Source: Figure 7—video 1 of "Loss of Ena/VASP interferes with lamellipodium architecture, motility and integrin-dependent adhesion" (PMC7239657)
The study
The authors use CRISPR/Cas9 to remove members of the Ena/VASP family of actin regulators (Evl, VASP, Mena) from mouse cell lines, and test what they do in cell protrusion, migration and adhesion.

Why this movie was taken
It belongs to the adhesion experiments. Mouse embryonic fibroblasts were seeded onto fibronectin and filmed in phase contrast (20x objective); no fluorescence is shown. Three panels, left to right: MVD7, the parental line, lacking Mena and VASP but still expressing low levels of Evl; MVE-KO, the same line with Evl also knocked out; and "Evl rescue", MVE-KO cells given EGFP-tagged Evl. In the third panel asterisks mark the cells expressing EGFP-Evl; unmarked cells there are presumably not expressing it. The methods give one image every 30 s for 1 hr. The clock is min:s; it reads 00:00 in both the first and last frames, probably because it rolls over at 60 min. Scale bar 25 µm.

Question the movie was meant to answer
Does the presence or absence of Evl make a difference to how these fibroblasts spread on fibronectin, and if so, how?

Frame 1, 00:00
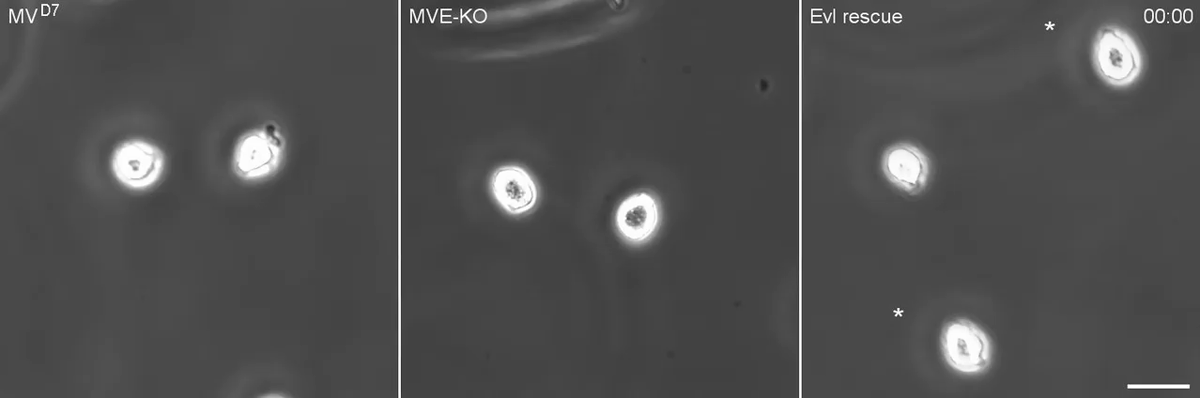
These fibroblasts are about to convert from suspended spheres into flat, adherent cells, a change driven by integrins and actin together. In fibroblasts generally, integrins bind fibronectin and signal through kinases such as FAK and Src to Rac. Rac then activates WAVE and the Arp2/3 complex, which build a branched actin network that pushes the lamellipodium outward. New adhesions under that edge mature as talin and vinculin couple them to actin, giving the network something to push against. Ena/VASP proteins work at both sites: at the edge they speed filament elongation and protect barbed ends from capping, and in focal adhesions they are recruited through zyxin and related partners. The panels therefore ask what the last family member contributes, comparing low endogenous Evl, none, and EGFP-Evl added back. The unmarked rescue cell is probably a knockout control within the same field.

For now every cell is still essentially unspread. Each is a round or slightly oval body roughly 20 µm across, and its thickness makes it phase-bright with a strong halo. No cell shows a clear flat lamella, so the genotypes start from similar shapes. Phase contrast cannot show whether integrins have already engaged fibronectin underneath.

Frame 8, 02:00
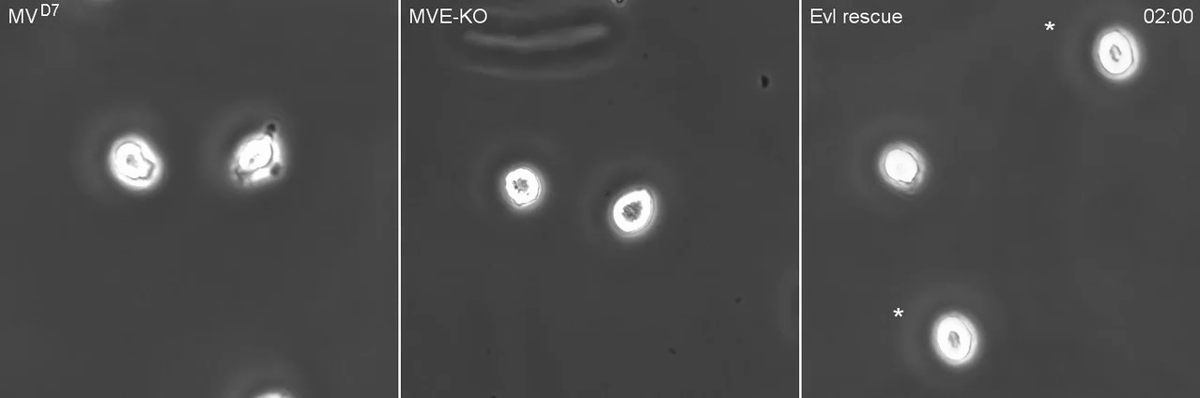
The fibroblasts are still in the lag before spreading. Two minutes on, every body remains compact and phase-bright and no genotype has laid down a flat lamella, so nothing yet separates the lines by Evl.

Their surfaces are active, though. The MVD7 cells change outline, and one grows small, rounded, phase-dark bumps along its lower margin between 01:30 and 02:00. In freshly plated fibroblasts, blebs form when actomyosin pressure pushes membrane off the cortex, but these bumps darken and enlarge in place, so they are more likely early actin protrusions. The dark body on that cell was there from the start. One MVE-KO cell becomes rounder while the other draws out a blunt corner, perhaps a first local contact.

Several cells, most clearly the lower EGFP-Evl cell, shift by up to about 5 µm without extending a leading edge, and by different amounts in the same field, so this is not stage drift. That suggests loose attachment, with the cells rolling or being nudged by medium rather than crawling. Integrins are probably still forming their first bonds, before Rac and Arp2/3 drive visible protrusion.

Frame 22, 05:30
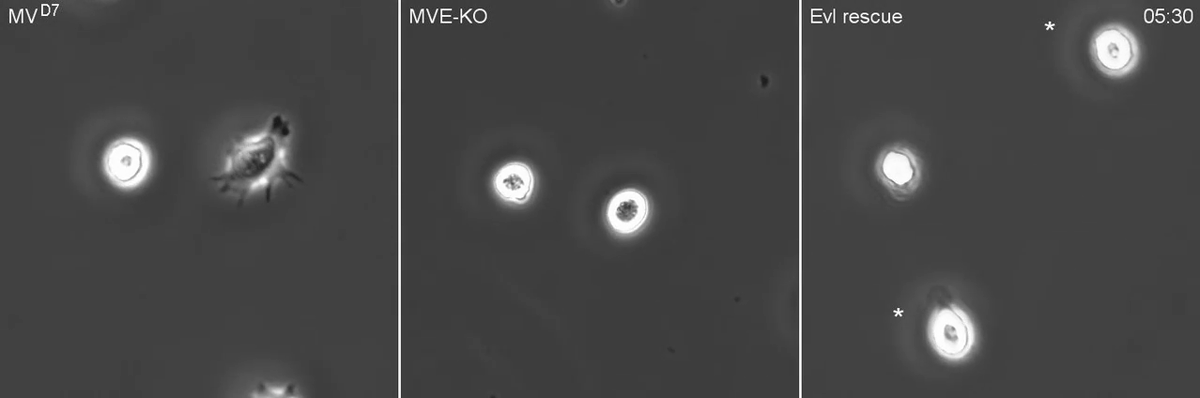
One MVD7 fibroblast has begun to spread: its body thins and loses its phase-bright glare while tapered spikes grow outward around its margin. The bumps seen at 02:00 lengthen and persist as spikes instead of rounding up and retracting, and by 05:30 several reach roughly 5-10 µm. Their outward growth argues against retraction fibres and fits filopodium-like actin bundles, probably elongated by formins, residual Evl or both, and gripping fibronectin through integrins as the body is drawn down.

Its MVD7 neighbour instead becomes rounder and stays unspread, so cells of one genotype start at different times. Both MVE-KO cells remain compact. The lower EGFP-Evl cell puts out a small, thin, rounded protrusion from about 04:00, either a first lamella or a bleb, and the unmarked rescue cell shows a faint rim by 05:30. An Evl-dependent delay is possible, but so few cells cannot establish it.

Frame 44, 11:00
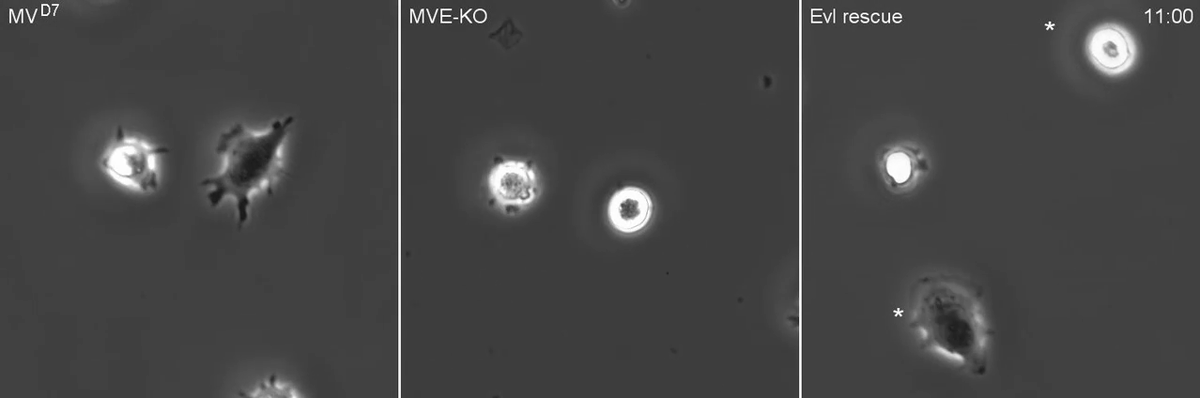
The lower EGFP-Evl fibroblast goes from sphere to flat cell in about three minutes. Its thin protrusion persists and gains dark tips by 06:30, so it was an early lamella rather than a bleb, while a spike appears at the opposite pole. By 08:00 the body loses most of its phase-bright glare, and by 11:00 a broad, nearly continuous lamella surrounds much of a darker, off-centre body. Such a sheet suggests branched actin pushing along a wide front, perhaps with EGFP-Evl speeding filament elongation there.

The first MVD7 cell instead widens its spikes into separate blunt arms, and its neighbour begins protruding at about 09:00-10:00. One MVE-KO cell puts out short stubs by 10:00, so Evl is not needed to start protruding, though its body stays tall. The other MVE-KO cell and the upper EGFP-Evl cell remain round, and the unmarked rescue cell has only small projections. Variation within each line is still large, so the sheet-versus-arms difference is only a lead.

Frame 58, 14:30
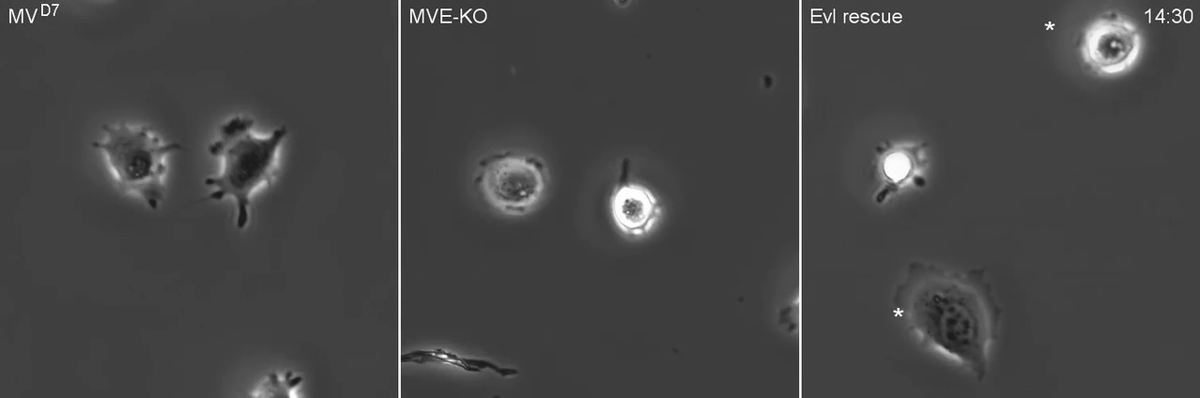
Flattening now occurs in all three lines, including the line lacking every Ena/VASP protein. The later MVD7 cell loses most of its phase-bright glare between 11:30 and 14:00, and thin lamella fills in between its spikes. Its neighbour keeps its separate arms and gains little area, so MVD7 cells can spread either way, which weakens the sheet-versus-arms contrast.

The MVE-KO cell whose body was still tall at 11:00 has since thinned into a round disc with short dark patches at its rim. It loses its glare in about two and a half minutes, as quickly as the lower EGFP-Evl cell did, so Evl is not needed for a fast sphere-to-disc step. The other MVE-KO cell lengthens a stub, visible from about 12:00, into a spike of roughly 10 µm by 14:30, and the unmarked rescue cell does something similar. Such projections therefore don't need Ena/VASP. In B16-F1 melanoma cells, too, filopodia can form without any Ena/VASP protein, for example with active mDia2 (PMC10047565), so formins probably elongate this actin.

The lower EGFP-Evl cell keeps widening its lamella, now the broadest sheet in view and thin enough to reveal granules in its body. The upper EGFP-Evl cell has only small protrusions and is just starting to thin, so expressing Evl does not guarantee an early start.

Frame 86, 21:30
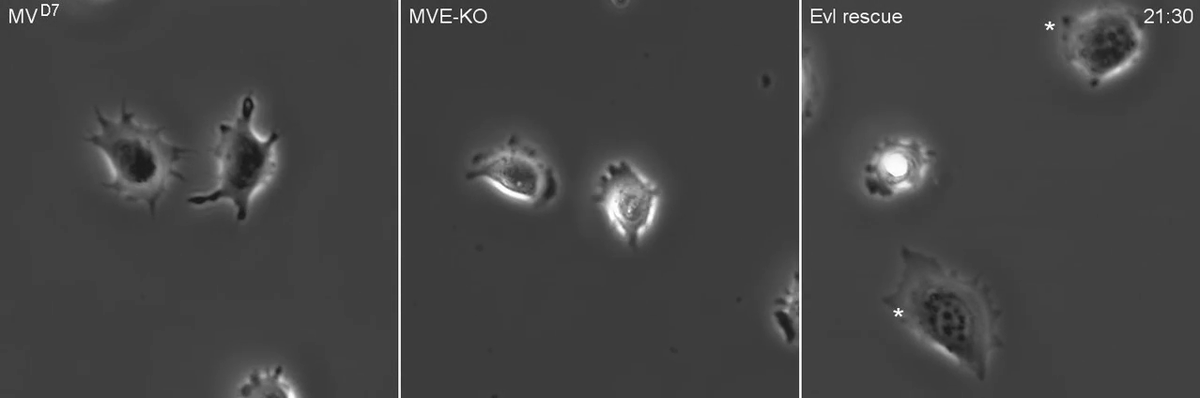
The fibroblast lacking all Ena/VASP proteins can flatten, but one now fails to hold its spread edge. This MVE-KO cell stays a near-circular disc until about 18:00. Its lower margin then straightens and thickens, and by 21:30 it has pulled inward, leaving a half-moon with protrusions along the opposite side and both ends. Actomyosin contraction probably overcame weak adhesions there, though normal polarization could look similar. In other spreading fibroblasts, myosin-driven retraction has to wait for actin bundles that take about 20 minutes to form (PMC6310885), so such a late pull would be no surprise. Its neighbour broadens and shortens its spike, adds stubs and a foot at its lower end, and slowly loses its phase-bright glare.

The late-starting upper EGFP-Evl cell flattens mostly between 13:30 and 17:00, and its granules are visible by 21:30. That is no faster than the first MVE-KO cell managed, and at 18:00 both knockouts cover about as much area as this cell, so neither the speed nor the extent of first spreading cleanly follows Evl. The lower EGFP-Evl cell does stand out, keeping its much broader sheet and extending a pointed corner. The unmarked cell keeps replacing short stubs around a tall body.

The MVD7 cells keep spiky margins; one lengthens its separate arms, so low Evl has not yet restored a broad sheet.

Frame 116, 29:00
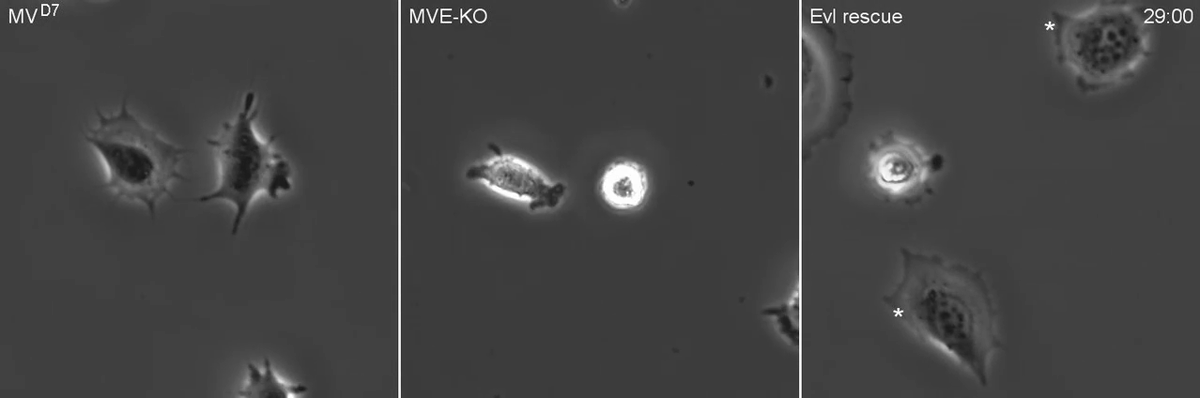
Adhesion in the cells lacking all Ena/VASP proteins is failing to keep pace with contraction. The MVE-KO fibroblast that had been flattening reverses course: it thickens by 22:30, keeping a thin tail, and by 24:00 is almost a phase-bright sphere, then stays round. Actomyosin tension probably tore weak young adhesions loose. Mitotic rounding is possible, but no division follows here. Its neighbour loses its half-moon as the opposite side also draws in, leaving a narrow bipolar body with dark, ruffling clumps at both ends. It still builds actin protrusions, so holding on looks more impaired than pushing out.

Both EGFP-Evl cells keep their area, and the upper one completes a lamella around most of its body. MVD7 cells also hold on: one keeps its spiky sheet, the other replaces a thick arm with thinner extensions and grows a lobed ruffle after 26:30.

The unmarked rescue cell spreads little, although its body becomes less phase-bright. An unmarked cell at the field edge, its Evl status uncertain, expands a broad lamella.

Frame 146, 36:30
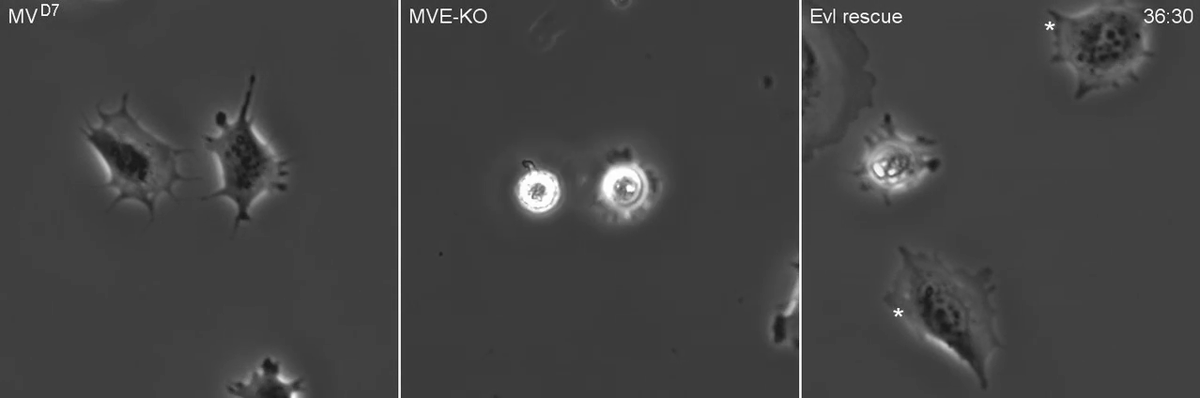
The second MVE-KO fibroblast now loses its grip too, and does so abruptly: between 29:00 and 30:00 its bipolar body collapses into a phase-bright sphere. One end lets go first, leaving only thin, taut strands at 29:30, and the body then recoils about 10 µm toward the end that still carries a ruffling clump. Recoil within about a minute fits adhesions at one end giving way under actomyosin tension better than gradual disassembly. The sphere then stays where it landed, so some attachment probably survives at that end, and only a thin hooked projection appears by 36:30.

Its neighbour, round since 24:00, tries again. Its outline becomes lumpy by 31:30, probably blebs or ruffles, then dark protrusions form at shifting sites and ring much of its margin by 36:30. Restarting without dividing makes mitotic rounding unlikely and shows the cell is alive, with actin still able to push. Losing all Ena/VASP seems to make spreading unstable.

Both EGFP-Evl cells hold their area. Both MVD7 cells remain flat as well; one trades its lobed ruffle for short spikes and a long, thin arm. Low Evl may therefore suffice for holding on. The unmarked rescue cell still only cycles stubs around a tall body.

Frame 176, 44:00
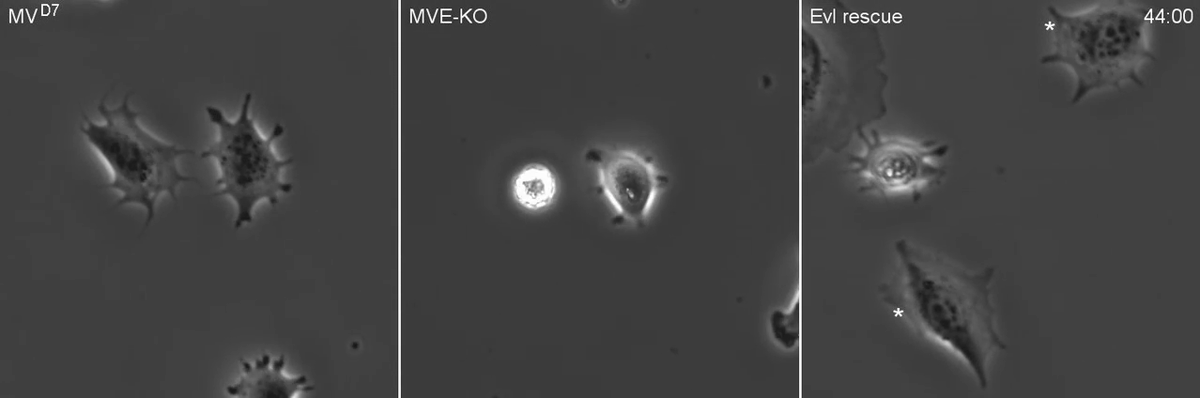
The fibroblast lacking all Ena/VASP proteins that rounded up at 24:00 now spreads a second time, so its failure to hold on was reversible. Until about 40:00 its dark protrusions gather along one side while the body stays tall. Then, by 41:30, a foothold forms at the opposite end and the body is drawn into a teardrop, losing much of its phase-bright glare. By 44:00 it is held at several separate points, with taut, thick margins between them. That shape suggests actomyosin tension borne by a few adhesions, with little lamella filling the gaps.

Its MVE-KO neighbour remains a sphere. Its hooked projection is gone by 39:00, and the small lobes that follow come and go at different sites, more like blebs than anchored protrusions.

Both EGFP-Evl cells hold their lamellae even as their edges begin to curve inward between pointed corners, so they seem to bear tension that the knockouts do not. The MVD7 cells stay flat too, one shortening its long arm into a spiky star. The unmarked rescue cell loses a large protrusion after 40:00 but keeps radial spikes and lowers its body slightly, so spreading without marked Evl is slow rather than blocked. The lamella of the unmarked edge cell now reaches its spikes, so it no longer spreads in isolation.

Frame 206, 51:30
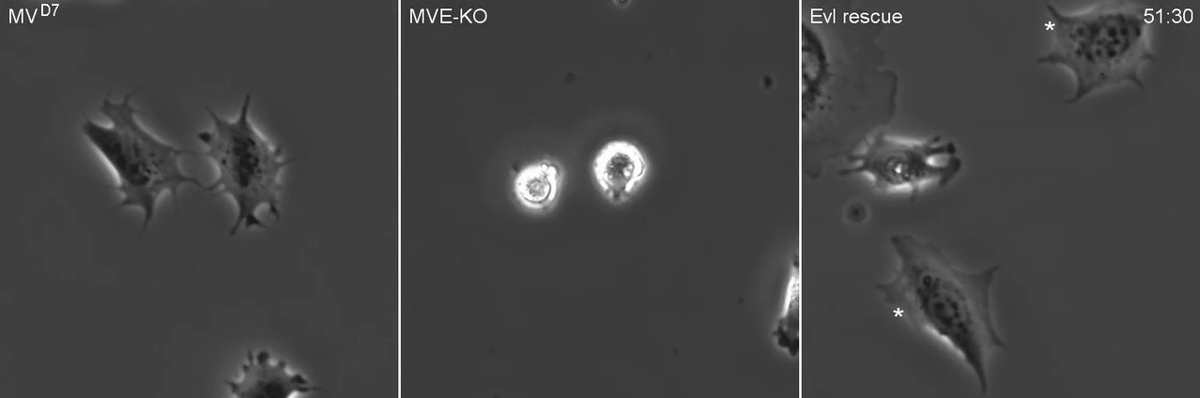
The fibroblast lacking all Ena/VASP proteins loses its grip a second time, so re-spreading did not lead to stable adhesion. Its teardrop still stands on separate points at 45:00, but by 46:30 it has dropped a lower foothold and is stretched between a dark clump and a narrow tail. By 47:30 it is thickening even as new stubs line one side, and by 49:00 it is a phase-bright sphere. The order suggests that losing a few contacts loaded the rest until actomyosin tension pulled them free. A dark stub appears by 50:00 but shrinks again.

Its round neighbour shoots out a finger more than 10 µm long by 45:00. The finger sways and folds for several minutes on the same side of the cell, so its tip is evidently not attached, and by 50:00 it has drawn back into a bright lobe there. Only at 51:30 does a dark stub on the opposite side hint at a new hold. A partly visible MVE-KO cell at the field edge also becomes brighter, perhaps thickening.

Both EGFP-Evl cells and the MVD7 pair stay flat. Thin arms of the two MVD7 cells meet by about 51:30, a first contact between spread cells. The unmarked rescue cell extends a forked arm and lengthens, so it is still spreading slowly.

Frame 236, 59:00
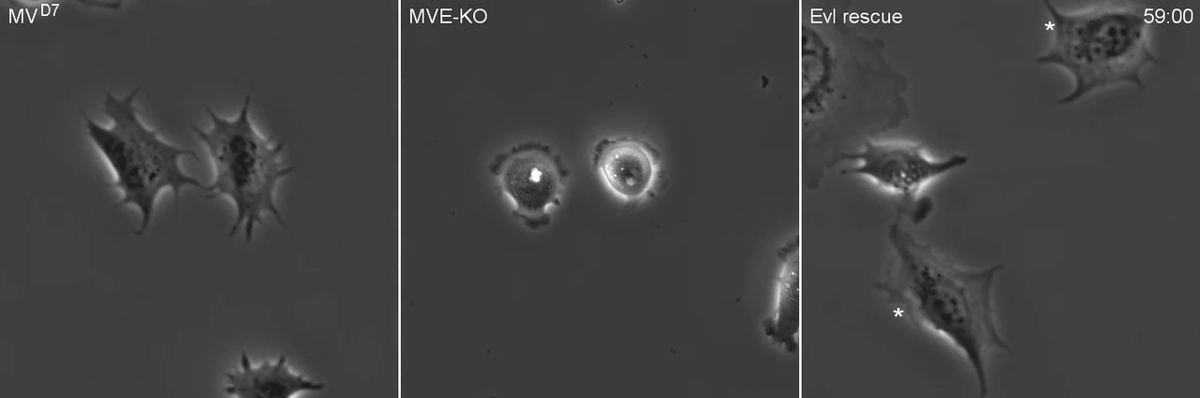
Both round MVE-KO fibroblasts spread again, so losing every Ena/VASP protein has not removed the ability to spread, even after an hour with detachments. One flattens within about two and a half minutes: it starts to lose its phase-bright glare at about 51:30 and is a thin, granular disc by 54:00. Its swaying finger re-extends at 53:00-54:00, never anchors, and shrinks to a bright knob on the cell's upper surface. The neighbour loses its glare more gradually from about 54:00 and gains a narrow lamella. A second fast flattening without Evl again shows that getting flat is not the limiting step; stability and final area separate the lines better.

Dark patches gather around both KO margins by 59:00, probably ruffles where branched actin still pushes. In the faster cell the upper rim and a lower foot persist for minutes, so some of this edge probably grips fibronectin. Its lower margin is already pulling inward between patches, so tension is building again.

Both EGFP-Evl and both MVD7 cells stay flat, and the MVD7 arms remain in touch. The unmarked rescue cell merges its forked arm into one and extends a dark lobe below, remaining less spread than the MVD7 and marked cells.

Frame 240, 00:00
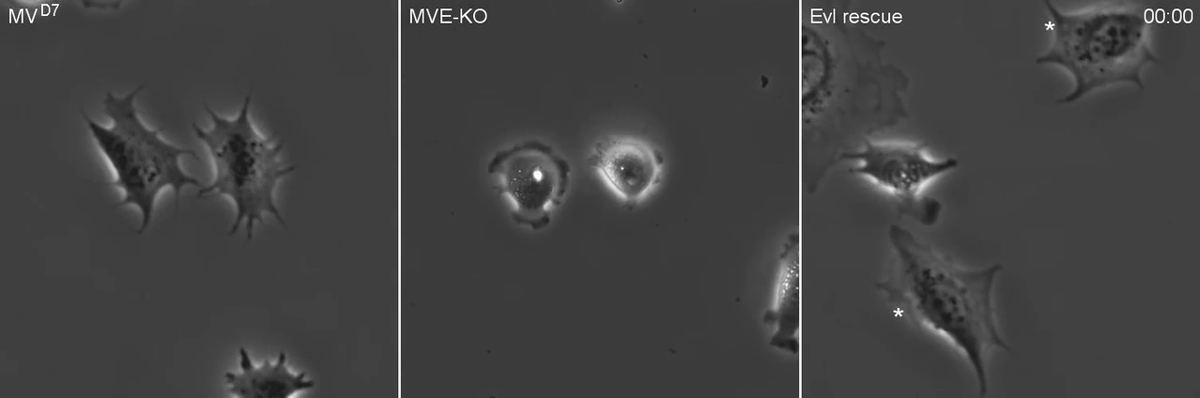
Both MVE-KO fibroblasts are still spreading as the hour ends, but their margins already show tension between a few footholds. In the flatter one, the dark patches lengthen and join into broad arcs, while its lower foot holds and the edges beside it stay drawn in. Its neighbour changes from round to angular, with a straight, taut side and a pointed lower end. Whether either cell will hold cannot be told.

Both EGFP-Evl cells and both MVD7 cells remain flat. Counting the halo, each knockout covers roughly 900-1,100 µm², each MVD7 cell about 1,500-1,600 and the lower EGFP-Evl cell about 1,850; the upper one runs into the field edge. The unmarked rescue cell shortens one arm slightly as its dark lobe shifts.

Overall, Evl appears to matter more for stable, extensive spreading than for starting it. Weak adhesion, perhaps through poorer actin-adhesion coupling, would explain the knockouts' repeated detachments, but there are few cells and no adhesion marker here.

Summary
Fibroblasts spread when integrins grip fibronectin, actin assembly pushes the edge outward and adhesions carry the resulting actomyosin tension. Ena/VASP proteins can act at the edge and in adhesions; in a companion movie, EGFP-Evl in Ena/VASP-deficient melanoma cells concentrates in focal adhesions. All the fully visible cells start as phase-bright spheres.

One MVD7 cell begins spreading by 05:30 and the other flattens between 11:30 and 14:00; both stay flat with spiky margins, and their arms meet by about 51:30. The lower EGFP-Evl cell spreads into a broad lamella by 11:00, the upper one flattens between 13:30 and 17:00, and both hold their area while changing shape.

Both MVE-KO cells protrude and flatten but cannot stay spread. One rounds up by 24:00, spreads again by 44:00, then detaches by 49:00. The other flattens by 14:00, becomes bipolar and collapses between 29:00 and 30:00, recoiling about 10 µm toward one end. Both spread again from about 51:30-54:00 but end small. The unmarked rescue cell spreads slowly and stays smaller than the MVD7 and marked cells, without collapsing. The likely reading is that actomyosin tension outlasts the knockouts' weak attachments; neither force nor adhesion was measured.

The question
Partly. Evl appears to make a difference to keeping and extending a spread shape: cells with it, even at low endogenous levels, remain flat and keep gaining area, whereas cells lacking it repeatedly round up. Starting is not clearly Evl-dependent, since the upper EGFP-Evl cell was still round at 11:00 while one knockout had stubs. Nor is the flattening step: one knockout flattened in about two to three minutes, like the MVD7 and EGFP-Evl cells, and at 18:00 both knockouts covered about as much area as the upper EGFP-Evl cell. Frames at 29:00 and 44:00 show the contrast best, each with one round knockout beside flat MVD7 and EGFP-Evl cells. By the last frame the knockouts cover roughly 900-1,100 µm² with halo, the MVD7 cells about 1,500-1,600 and the lower EGFP-Evl cell about 1,850.

Two followed cells per condition are few, and the upper EGFP-Evl cell reaches the field edge. The unmarked rescue cell held on, though a neighbour's lamella touched it from about 44:00, and that unmarked edge cell spread broadly, so Evl status does not cleanly predict behaviour. The mechanism is not shown.

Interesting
1. Knockout cells cycle between spreading and rounding. Their adhesions may fail under tension, although excessive contractility would look similar. In other spreading fibroblasts myosin-driven retraction needs actin bundles that take about 20 minutes to form (PMC6310885), and the first knockout margin pulls in only after 18:00. I am confident of the cycling, moderately of the cause. Partial myosin inhibition, traction force measurement and live paxillin or vinculin imaging would help separate these.

2. Knockout cells still make spikes and stubs, including one that lengthens from about 3 µm at 12:00 to 10 µm at 14:30. Formins may elongate this actin; Ena/VASP-deficient melanoma cells also form filopodia, for example with active mDia2 (PMC10047565). I am confident that they protrude but unsure how. Actin imaging with formin depletion would test it.

3. The upper EGFP-Evl cell is nearly circular at 29:00 but has pointed corners with inward-curving edges by 44:00, without rounding up; the lower one changes similarly. They may have moved from pushing outward evenly to carrying tension between strong corner adhesions. I am confident of the shape change, moderately of its meaning. Imaging adhesions and myosin, and testing whether myosin inhibition relaxes the curved edges, would show this.

